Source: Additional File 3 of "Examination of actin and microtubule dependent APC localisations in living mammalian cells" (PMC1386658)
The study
The authors transfect COS-7 cells (monkey kidney line) with human APC, the adenomatous polyposis coli tumour suppressor, fused to GFP. They film where the protein sits and how it behaves, and compare full-length with shortened versions and untreated cells with cells given cytoskeletal drugs.

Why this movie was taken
It is part of the basic description of full-length GFP-APC in untreated cells, and looks closely at small spots (puncta) of GFP-APC near the cell periphery. GFP-APC is the only marker; microtubules and the cell outline are not separately labelled. It is a single widefield fluorescence view (63x oil lens, 37°C), cropped to a small region. It is shown with inverted contrast, so darker means more GFP-APC. One frame every 3 s, 11 frames, so about 30 s in all; no clock is printed. The arrowhead was added by the authors to point out one example punctum. The bar at the bottom is probably 10 µm, as in the matching figure; the movie caption does not state it.

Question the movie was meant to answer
How do GFP-APC puncta near the cell periphery behave over time, and if they move, in what direction and how far?

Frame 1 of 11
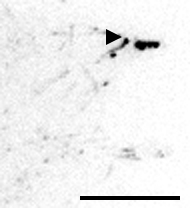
APC is a large scaffold protein best known for helping to destroy β-catenin, but it also binds microtubules directly through its C-terminal region, and indirectly through EB1 and kinesin-linked partners. In other work on epithelial cells, APC particles travel outward along a subset of microtubules and collect near plus ends at the cell edge, where they are thought to stabilise microtubules and support protrusion. This movie asks whether GFP-APC puncta in an untreated COS-7 cell move this way, and in which direction and how far.

At the start, the protein is distributed very unevenly. The diffuse cytoplasmic haze is denser on the side away from the large cluster, so the cell interior probably lies there and the cluster near the periphery. That cluster, about 2.5 µm long, holds the most GFP-APC. Just inward of it, the marked punctum caps a tapering, gently curved streak a few micrometres long, as expected if APC coats the end of a microtubule, although no tubulin label confirms the track. A compact punctum sits beside this streak and another lies alone further away, while fainter short lines suggest sparse APC on other filaments. A second peripheral region holds only weak clusters. One frame cannot show which puncta are moving, or whether overexpression has enlarged these accumulations.

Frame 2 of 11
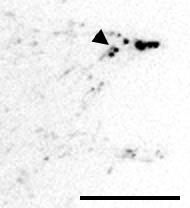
APC is withdrawing inward from the marked site and leaving material behind. The coat joining the original punctum to the rest of the streak has vanished within 3 s, yet that punctum stays in place with about 80% of its signal. A second compact punctum now sits about 1.3 µm further in, where the streak had run, and a short, less compact patch lies just inside it, with a faint tail running deeper into the cell. The arrowhead points at this pair; its offset fits the patch at least as well as the punctum, so the marked APC has retreated by about 1.3–1.6 µm, or 0.4–0.5 µm/s.

That is too fast and directed for free diffusion of so large an assembly. Loss of the coat from its outer end inward, with spots stranded along its course, is what a shrinking microtubule end shedding APC would produce. In LLC-PK1 cells APC can follow depolymerising as well as growing plus ends (PMC11617872). Dynein pulling APC off an intact microtubule is possible, because tubulin is unlabelled, but it would not by itself explain the bare stretch.

The neighbouring punctum shifts only about 0.2 µm and the large cluster holds its place, so APC here includes both mobile and tethered pools.

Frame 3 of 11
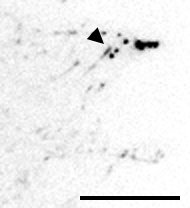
APC is moving in both directions near this edge while its brightest deposits stay put. The marked APC is an elongated patch beside the two compact puncta, and it has shifted about 0.5 µm further inward. Those two puncta barely move, so the one that appeared along the old streak looks like APC left behind rather than the moving particle. The patch has a fainter coat running inward from it and almost none outward, as expected if it sits at the retreating end of a filament.

A second APC particle is also heading inward, on a separate course nearer the neighbouring edge. It covers about 0.8 µm, or 0.27 µm/s, so retreat is not peculiar to the marked APC.

Further into the cell, a faint streak has probably advanced about 1.3 µm toward the periphery, now with a compact head and a tail trailing inward. Roughly 0.4 µm/s along a straight path fits APC riding a growing microtubule plus end, or slow kinesin-driven transport; without a tubulin or EB1 label the two remain open. In the weaker peripheral region a thin line of APC likewise lengthens outward.

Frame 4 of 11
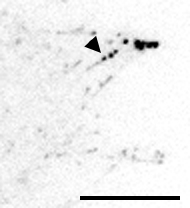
The marked APC has gathered into a compact punctum, now about 0.8 µm from the middle of the previous patch and lying inward of the two compact puncta that have stayed behind, so that the three form a row. Net displacement is inward at roughly 0.26 µm/s, but part of it could be the elongated patch condensing near its inner end. Condensation would suit APC being swept together as a filament end shortens; smearing by motion during the previous exposure could also have made the patch look long. Its faint tail runs inward at a shallower angle than before, so the presumed microtubule may have swung sideways, carrying APC with it.

The second inward-moving particle keeps pace, covering about 1.0 µm, or 0.33 µm/s.

Nearby, APC extends as a new streak about 1.3 µm outward from a spot that stays put, suggesting outward transport or binding along a growing filament. In the weaker peripheral region the thin line has also pushed its end outward, by about 0.5 µm. The streak that advanced earlier has lost its compact head and gained little ground, so such runs seem intermittent. The large cluster remains anchored.

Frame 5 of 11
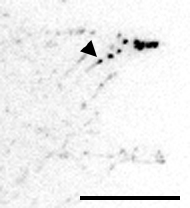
The marked APC punctum continues inward but slows, moving about 0.5 µm, or 0.17 µm/s. Its faint tail lies ahead of it, and because the tail's inner end barely moves, the gap shortens. This argues against motion smear and suggests that the punctum travels into a filament already thinly coated with APC. The gap opening behind it holds less APC than the tail in front, so the punctum appears to sit at the outer end of the coated stretch. A shrinking microtubule end pushing APC back would look like this; minus-end-directed transport is possible but would need the filament behind to be bare of APC.

The second inward-moving particle has stopped and lost about 40% of its signal, while another spot appears about 1.1 µm further in. It may have left part of its APC behind, although the two spots could be unrelated.

In the row, the middle punctum holds still, while the outermost moves about 0.3 µm toward the large cluster. Opposite movements along nearly one line suggest a shared track, although small separate shifts remain possible.

Two fainter streaks reach further outward, one by about 0.5 µm from its fixed spot, the other by at least 0.7 µm before the arrowhead hides it. APC there is probably following microtubule growth or moving outward with kinesin.

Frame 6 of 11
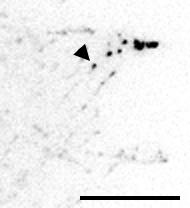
The marked APC punctum keeps going inward and speeds up again, covering about 0.75 µm, or 0.25 µm/s. It now sits where its tail lay, which supports travel along an APC-coated filament, presumably a microtubule. Most of that tail has faded, so its APC may have joined the punctum, come off, or left with a shrinking or swaying filament. Stop-and-go speed would suit either dynein-like transport or episodic microtubule shortening.

The middle punctum has shifted about 0.25 µm mostly sideways while the outermost holds still, bending the row, so my suggestion of a shared track for all three looks weaker.

On the nearby outward streak, APC has condensed into a darker, compact patch near the outer end without clear further extension. This fits outward-moving APC collecting at a microtubule tip, though a moving particle coming into focus is possible. The large cluster remains anchored.

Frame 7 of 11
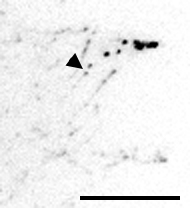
The marked APC accumulation has divided as it moves inward, leaving two dimmer spots about 0.9 µm apart. The arrowhead follows the leading one, roughly 1.1 µm from the previous position, or about 0.35 µm/s; the other has moved no more than about 0.4 µm. Together the two spots carry about the same GFP signal as the single punctum did 3 s ago, with somewhat over half in the one left behind. That makes partition of one accumulation much likelier than the arrival of a second particle, although two particles overlapping from the start could also separate. A shrinking microtubule end dropping part of its load while the rest travels on fits best, and the authors describe such partial deposition for a similar punctum in a companion movie. A motor pulling part of the load away is not excluded.

A tapered streak now lies just outward of the arrowhead. Its head occupies space that was empty 3 s ago, so it is probably the outward-moving APC hidden earlier. On the other streak, APC fills the gap between patches and both shift outward by about 0.2 µm, so delivery there continues slowly. The middle punctum slips about 0.3 µm inward while the large cluster stays anchored.

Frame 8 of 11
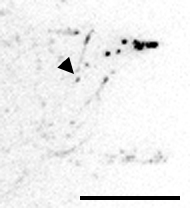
The leading half of the marked APC accumulation is still running inward, while the half left behind hardly moves. The leader covers about 1.1 µm, or 0.35 µm/s for a second interval, and keeps its signal; the trailing spot shifts only about 0.3 µm and dims, widening their gap to about 1.75 µm. Sustained separation strengthens the case that part of the load has been deposited and is perhaps losing APC, while the rest stays on a shrinking microtubule end or a motor.

APC retreats elsewhere in the same interval. On the other streak, below the row, the outer patch fades to a faint remnant as APC darkens about 1.1 µm further in, so outward delivery there has given way to withdrawal, probably because the microtubule shortened and left a little APC behind. On the course taken earlier by the second inward-moving particle, a dark spot also now sits about 1.0 µm further in than the nearest one 3 s ago.

The neighbouring outward track does the opposite: two patches give way to one denser, elongated patch with a thin extension beyond it and a long faint tail, consistent with outward-moving APC piling up behind a filament end. The large cluster stays anchored.

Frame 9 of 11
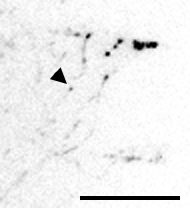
The marked APC particle is still being carried inward, covering about 1.1 µm for a third successive interval, or roughly 0.38 µm/s, on a nearly straight course. Three similar steps show a sustained run, which steady microtubule shortening or a processive motor could each produce. No coat of APC shows on either side of the particle now, so this interval alone does not separate them; the earlier stranding of APC along the route still favours a shrinking end. The particle has kept about the same total signal since it divided, so it is not clearly losing APC.

The half left behind is no longer separately identifiable. A diffuse spot about 0.5 µm outward now sits on the neighbouring track, which has swung sideways; the straggler may have joined it, or this may be different APC. On that track the elongated patch has condensed into a dark punctum about 0.3 µm further out, and the thin extension has nearly gone, consistent with APC reaching a filament end or the tip retracting.

The two puncta remaining in the row form a second row with the punctum that the marked APC left at the start. The outer two shift about 0.5 µm while the innermost stays fixed, making them nearly collinear and reviving the shared-filament idea, perhaps with one end swaying. The streak that withdrew edges outward about 0.3 µm, so a sustained reversal there is unlikely.

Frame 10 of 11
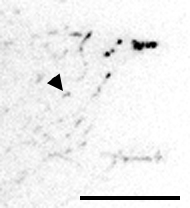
The marked APC particle still moves inward but loses pace and definition, covering about 0.6–0.7 µm, or just over 0.2 µm/s, after three faster steps. It is drawn out along a shallower line with little change in total signal, so its APC is spreading rather than disappearing, perhaps along a filament as the end slows, or as the particle changes track or drifts in focus. Microtubule shortening that slows or pauses would fit, as would stop-and-go motor transport.

On the neighbouring track, a small spot now sits about 1.2 µm outward of the diffuse spot and close to the dark head, while fainter APC remains near the old site. If the spot travelled, it moved outward at about 0.4 µm/s, opposite to the marked particle; whether it is the straggler is unknown.

In the row, the middle punctum slips about 0.5 µm inward between two stationary neighbours, which fits a particle sliding along a shared filament better than the whole row swaying. In the weaker peripheral region, separate deposits now join into a thin line, probably APC along a filament. The large cluster stays anchored.

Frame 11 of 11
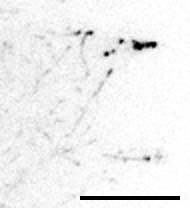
APC is now gathering toward the outer ends of several filaments, while the marked particle can no longer be followed securely. The authors' pointer is gone, and the nearest candidate is a faint spot about 0.9 µm further inward, close to the earlier pace, though it could be different APC. If my tracking since frame 3 holds, the particle had covered about 6 µm inward in 21 s.

On the neighbouring track, the small spot has given way to a thin continuous tail behind the dark head, which has bent sideways. The spot may have merged or spread along the filament, so a discrete outward run remains unproven. The head below the row edges outward by about 0.35 µm as separate deposits behind it become a tapered line. In the weaker peripheral region, APC now concentrates near the line's outer end, probably by outward transport or local capture.

The row barely changes and the large cluster stays anchored: inward runs, outward movement and tethering coexist, probably on microtubules.

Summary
APC binds microtubules directly and through partners such as EB1 and kinesins (PMC4895226). In this cell GFP-APC forms anchored, mobile and filament-coating pools, the filaments probably being microtubules. The large peripheral cluster stays in place for all 30 s apart from a creep of about 0.25 µm, and the spots just inward of it mostly make small shifts. In the first 3 s, the marked APC withdraws inward from its starting punctum, which stays behind, and a second spot is left along the route. It gathers into a compact punctum by 9 s, slows by 12 s, then divides at 18 s into two spots that together carry the same signal. Its leading part covers about 1.1 µm in each interval from 15 to 24 s, then slows and spreads by 27 s and cannot be followed securely at 30 s. A second particle moves inward from 3 to 9 s. Elsewhere APC moves outward, less steadily; one such streak falls back about 1.1 µm at 21 s and then advances again. By 30 s APC has collected at the outer ends of several thin tails, including one in the weaker peripheral region. Inward movement is best explained by shrinking microtubule ends that carry APC and shed some of it; outward movement could follow growth or use kinesin. GFP-APC alone cannot prove this.

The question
The movie answers partly. GFP-APC puncta near the periphery do not share one behaviour. The marked APC moves inward, away from the large cluster, by about 6 µm from 6 to 27 s, or nearly 8 µm from its starting punctum, averaging 0.3 µm/s with steps up to about 0.38 µm/s. Frames 4 to 9 show this best, covering about 4.5 µm in 15 s. Its identity is less certain in frames 1–3 and in frame 11. The speed is well below the 2 µm/s the authors give for motor-like APC puncta in another movie. APC can follow shrinking as well as growing microtubule ends in LLC-PK1 cells (PMC11617872). Other APC shifts outward, usually by 0.3–1.3 µm per step, but at 3 s intervals I cannot prove one continuous outward run. Inward is inferred from the haze, since the cell outline is unlabelled.

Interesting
First, the marked APC leaves material behind at the start and again at 18 s. The conserved signal at 18 s suggests that one assembly was partitioned rather than a second particle arriving, so a retreating end may drop part of its load. I am moderately sure, because two overlapping particles could simply have separated. Faster imaging with labelled tubulin and photoactivatable APC would test this.

Second, the large cluster keeps its general shape while APC nearby moves within seconds. It may be a stably anchored store, or it may exchange molecules without changing shape. Its signal falls by about 18%, much like other static spots, so this cannot be told from bleaching. FRAP of the cluster, with adhesion and membrane markers, would distinguish these.

Third, the APC left behind at 18 s may be picked up by the neighbouring track: a diffuse spot appears on that track at 24 s and one lies 1.2 µm further out at 27 s. Deposited APC could then be reused by a growing microtubule. This is a guess, since different particles may be involved. Tracking single photoactivated puncta with labelled tubulin and EB1 would test it.

